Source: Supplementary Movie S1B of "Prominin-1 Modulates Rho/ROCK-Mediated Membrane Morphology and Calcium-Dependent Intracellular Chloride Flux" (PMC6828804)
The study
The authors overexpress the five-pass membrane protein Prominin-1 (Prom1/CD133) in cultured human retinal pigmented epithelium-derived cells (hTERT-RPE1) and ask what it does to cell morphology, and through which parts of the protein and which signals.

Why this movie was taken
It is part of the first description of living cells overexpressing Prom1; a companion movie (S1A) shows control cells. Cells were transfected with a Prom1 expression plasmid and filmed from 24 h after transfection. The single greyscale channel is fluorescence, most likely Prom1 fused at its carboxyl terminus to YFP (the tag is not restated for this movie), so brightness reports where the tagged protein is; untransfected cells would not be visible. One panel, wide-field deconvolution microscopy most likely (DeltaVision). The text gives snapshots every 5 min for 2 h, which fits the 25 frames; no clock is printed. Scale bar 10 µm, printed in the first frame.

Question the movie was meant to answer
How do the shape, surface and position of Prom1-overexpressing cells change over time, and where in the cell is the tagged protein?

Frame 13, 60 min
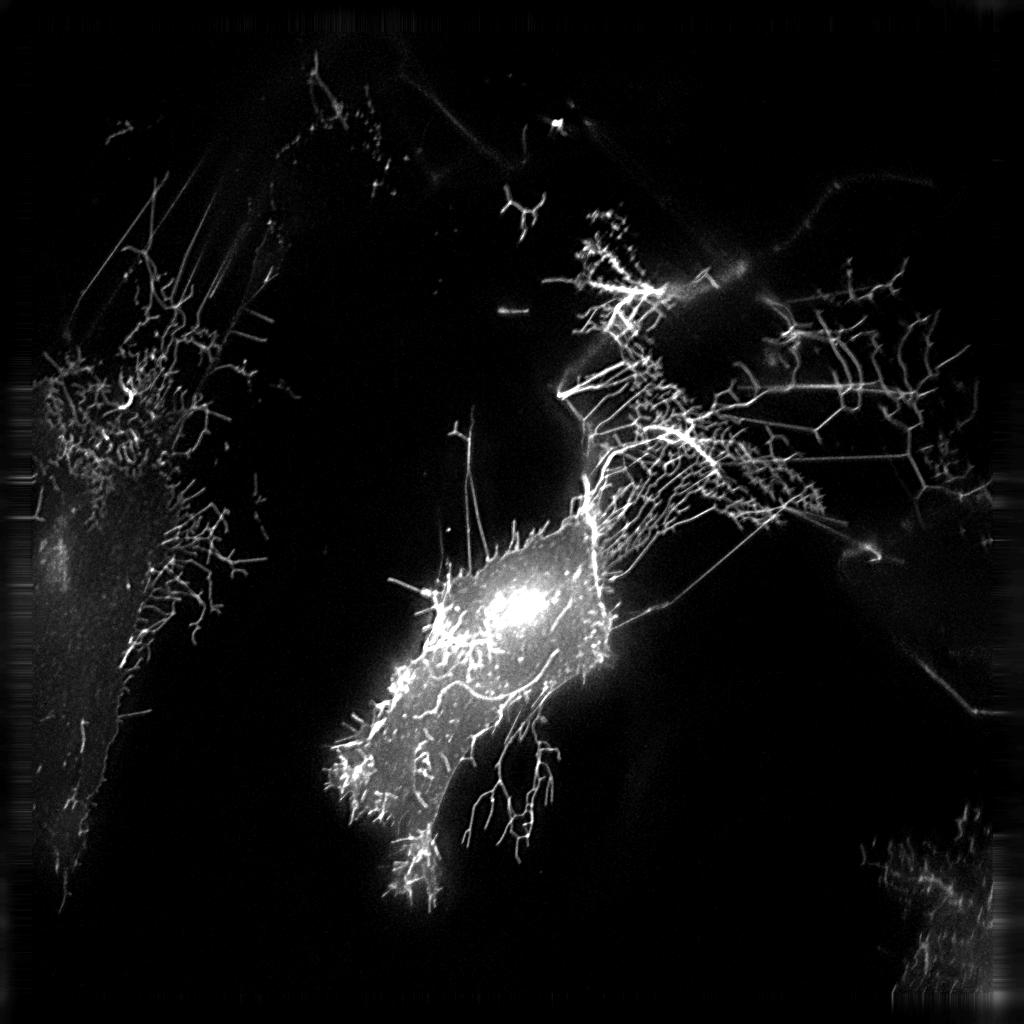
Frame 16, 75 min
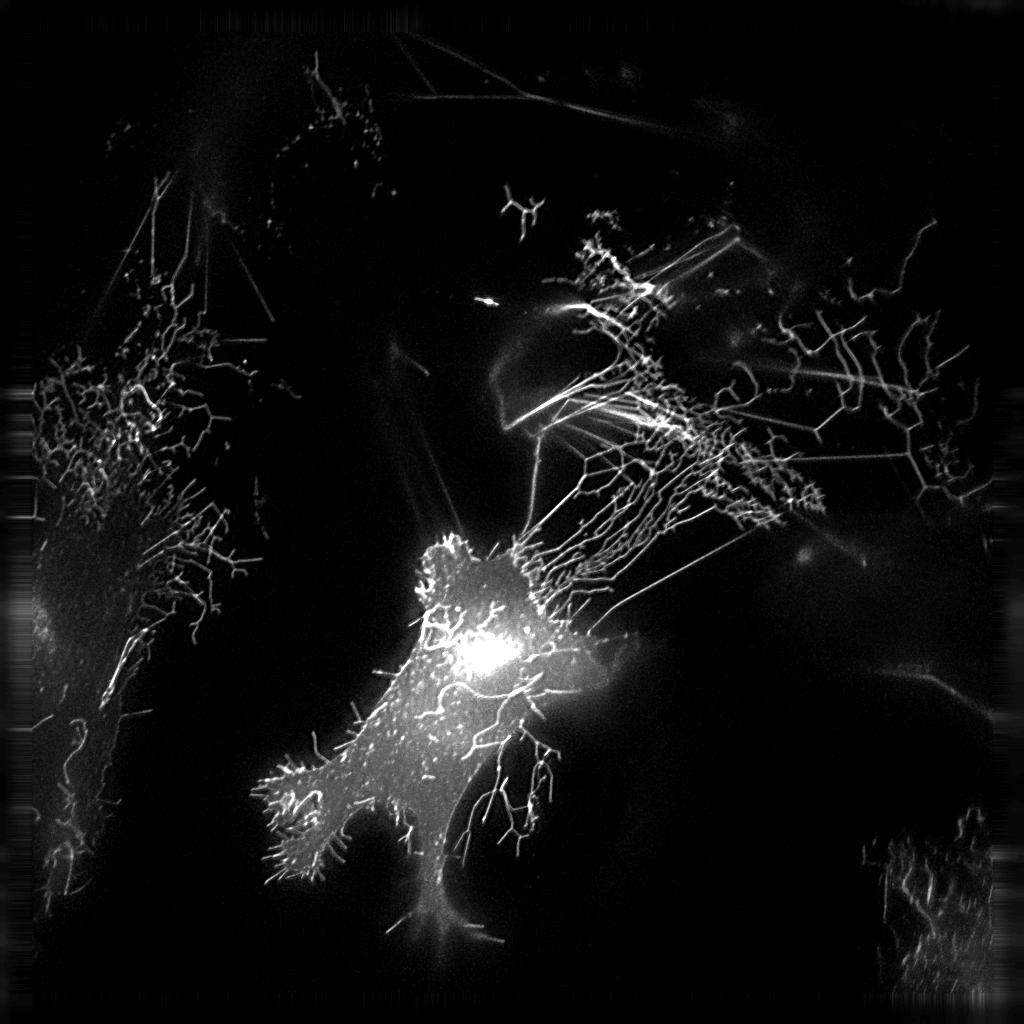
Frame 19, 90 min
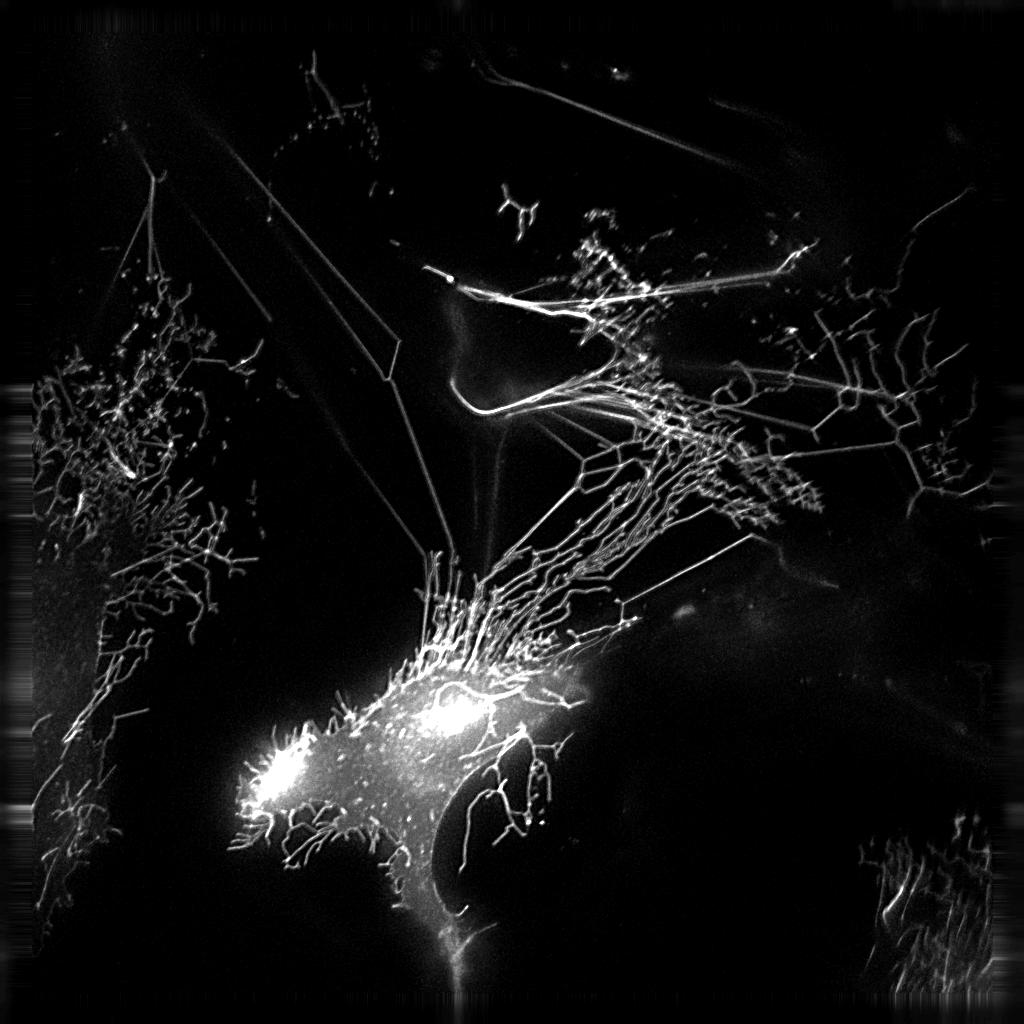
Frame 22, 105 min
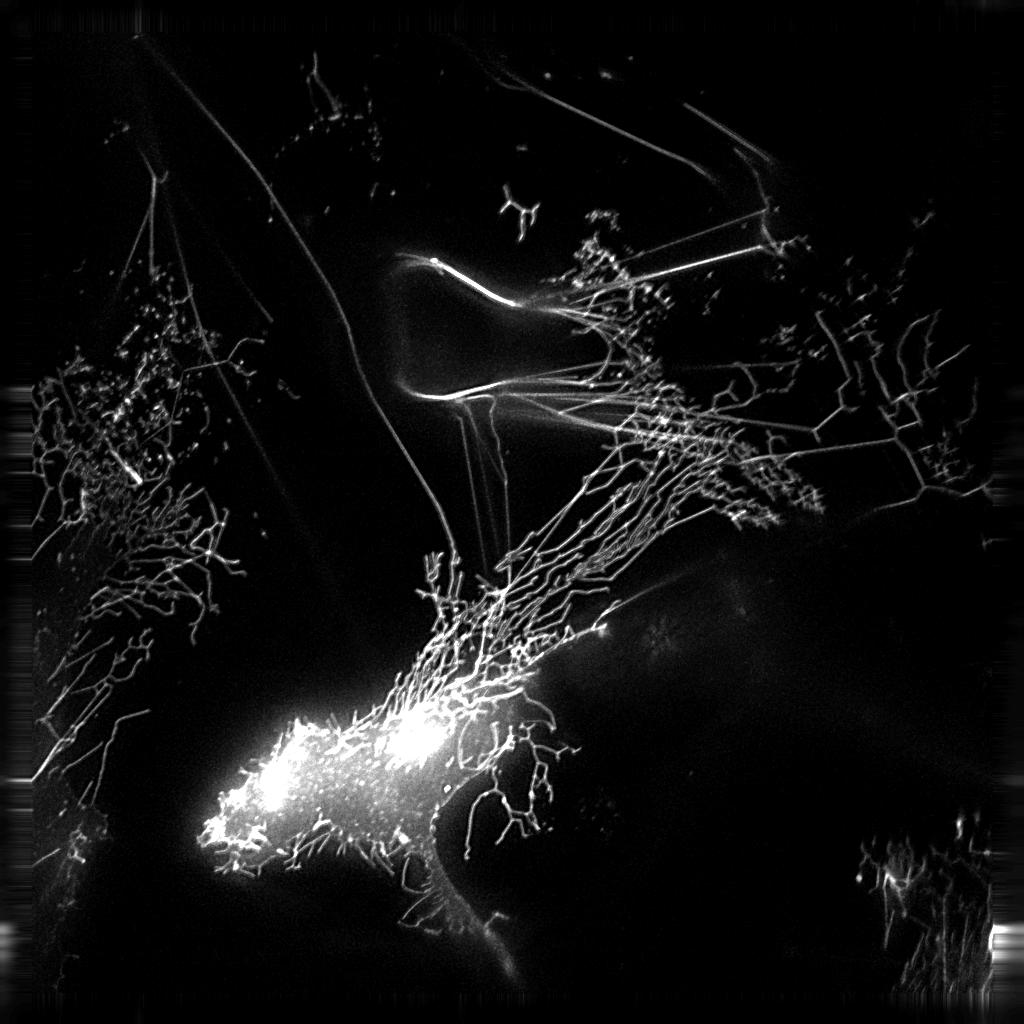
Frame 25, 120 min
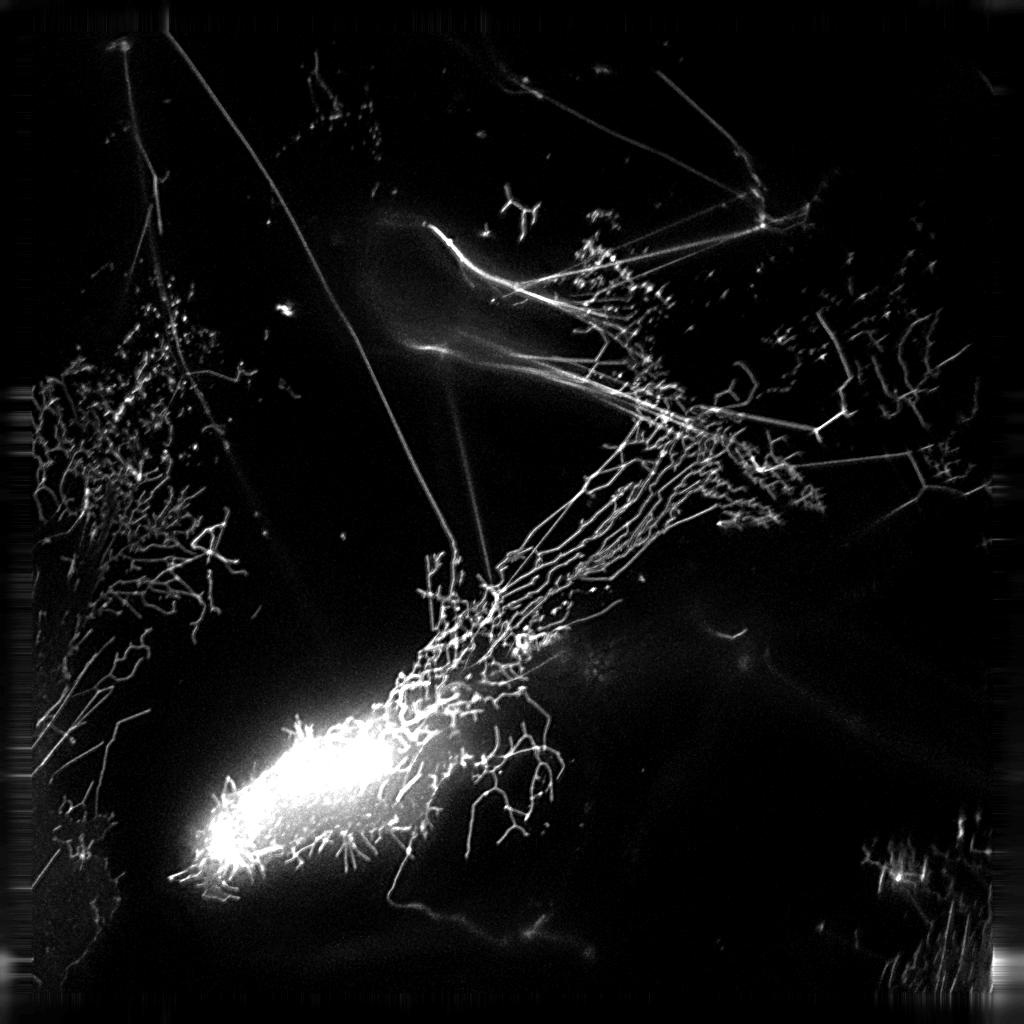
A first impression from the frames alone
Retraction fibres reorganise into a foam-like net with three-way junctions and closed polygons. Seen: fan fibres are kinked and joined at Y-junctions, with at least one closed polygon clear at 80-95 min, and parts of the net change shape as tension changes. Free tips fork away from the cell like antlers. Established knowledge: fluid membrane tubes pulled side by side can coalesce, and their junctions slide until tensions balance. Inference: much branching may come from tubes zipping together from their roots, not from actin branching or from Prom1 directly sprouting branches. This matters because branching is a natural readout of Prom1's effect. Pinned kinks could instead mark adhesions.

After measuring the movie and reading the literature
Most cell trail branch points stay put
In one Prominin-1-overexpressing cell, most branch points in the core of the fibre net left behind stayed in place for 30 minutes (30 of 39), while the net's free-hanging edge did shift and re-balance when a fibre let go.

As this cell crawls away it leaves a fan of bright membrane fibres. The first reader saw a net of three-way junctions and closed polygons and proposed that it reorganises like a foam, many branches being tubes zipped together. The decisive tests, cutting a tube, imaging every second and labelling actin and adhesions, cannot be done on this movie, so the cause of branching stays open.

The net is real: junctions, kinks and a polygon are clear from 70 min. It has two zones. In the fan core 30 of 39 branch points were still matched within half a micron after 30 min. In the suspended cables only 21% of 42 were, so the method can see movement. Across the wider net 171 of 314 branch points passed a strict persistence test; the rest are moving or missed.

At the margin the first reader is largely right. A corner with angles near 120 degrees vanished between 90 and 95 min. The corner attached to it was lost, and a further one moved and changed angles from 105/140/114 to 131/128/99. Two nodes about 6 µm away, not directly joined to it, did not change. Dim cells pass through as fibres move; their role is inferred.

Where do the branches come from? Of 59 lasting junctions in newly exposed fan, 48 were present in the first usable frame after the edge passed. This argues against later rearrangement, but it counts only junctions that lasted, and for 30 of them the timing is known only to about 10 min because one frame is defocused. Root-to-root zipping at the moving edge is therefore not excluded, and brightness at fan junctions (median ratio 0.63) favours truly joined tubes. One front lamella with spikes and holes thinned into a branched tree with a loop, showing another route. The single zipping pair parted again and kept about two fibres' brightness: contact or overlap, not merger.

My reading is retraction fibres that branch at or near the withdrawing edge and are then fixed, with a suspended margin that balances tension. Fixed position is measured; adhesion is inferred. The paper counts fibre number and length, and its Fig 1 shows branched fibres, but I found no discussion of branching. PMC11900186 already describes branched, anchored retraction fibres with three-way junctions. What remains is a time course in one Prom1-overexpressing cell, with no usable control for branching, and a caution that fibre counts may partly record how the edge withdrew.

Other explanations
1) Foam-like tension balance (first reader): FOR near-120 corner, and (577,486) moving and changing angles when it was lost. AGAINST the fixed core. About 0.05 for the whole net, 0.75 for the suspended margin.
2) Tube coalescence at the roots within one interval of edge passage, then fixing: FOR tether coalescence is established, and fan Y brightness (brightest arm / sum of others, median 0.63, IQR 0.57-0.71, n=305 measurements from 5 frames; 0.5 expected for joined tubes, 1.0 for bundles) favours joined tubes. AGAINST the only resolved zip (1 of 1) re-opens and keeps about two fibres' brightness. About 0.4 as the main source; not excluded.
3) Sprouting by actin or Prom1: FOR S2 shows sprouting at the edge and CD133 with Arp2/3 branches microvilli. AGAINST few late junctions in exposed fan (5 of 59, persistent ones only) and the paper's lack of cytochalasin B effect on fibre number and length. About 0.1 in the exposed fan; edge spikes may be sprouts.
4) Crossings or focus: contributes to some nodes; about 0.1 as the main account.

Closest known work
PMC11900186 (opened), the nearest: retraction fibres are 'extensively branched', with symmetric three-way tubular junctions, anchored at tips and discrete points; two pulled tubes coalesce into a junction. Same: branched, anchored fibres and tube physics. Differs: L929 cells, no Prom1, subject is bulging at junctions. Left as new: only the time course in one Prom1 cell (fixed core, shifting margin) and one reversible zip.
PMC10967083 (opened): review; CD133 overexpression branches microvilli via Arp2/3; likens the RPE1 fibres to retraction fibres.
PMC11405016 (opened): Prom1/Ttyh1 vesicles; no fibre branching found.
PMC5478281 (abstract only): reversible zippering of axons under tension.

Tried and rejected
Registration on the star remnant was unstable; fan and right remnant agreed and were used. The first angle fit wandered and was dropped. A loose cell mask included halo; a stricter one replaced it without its own null. Not possible here: laser cutting, seconds-scale imaging, actin or integrin labels, branch counts in the control. Overlap cannot be told from contact in the zipping pair.

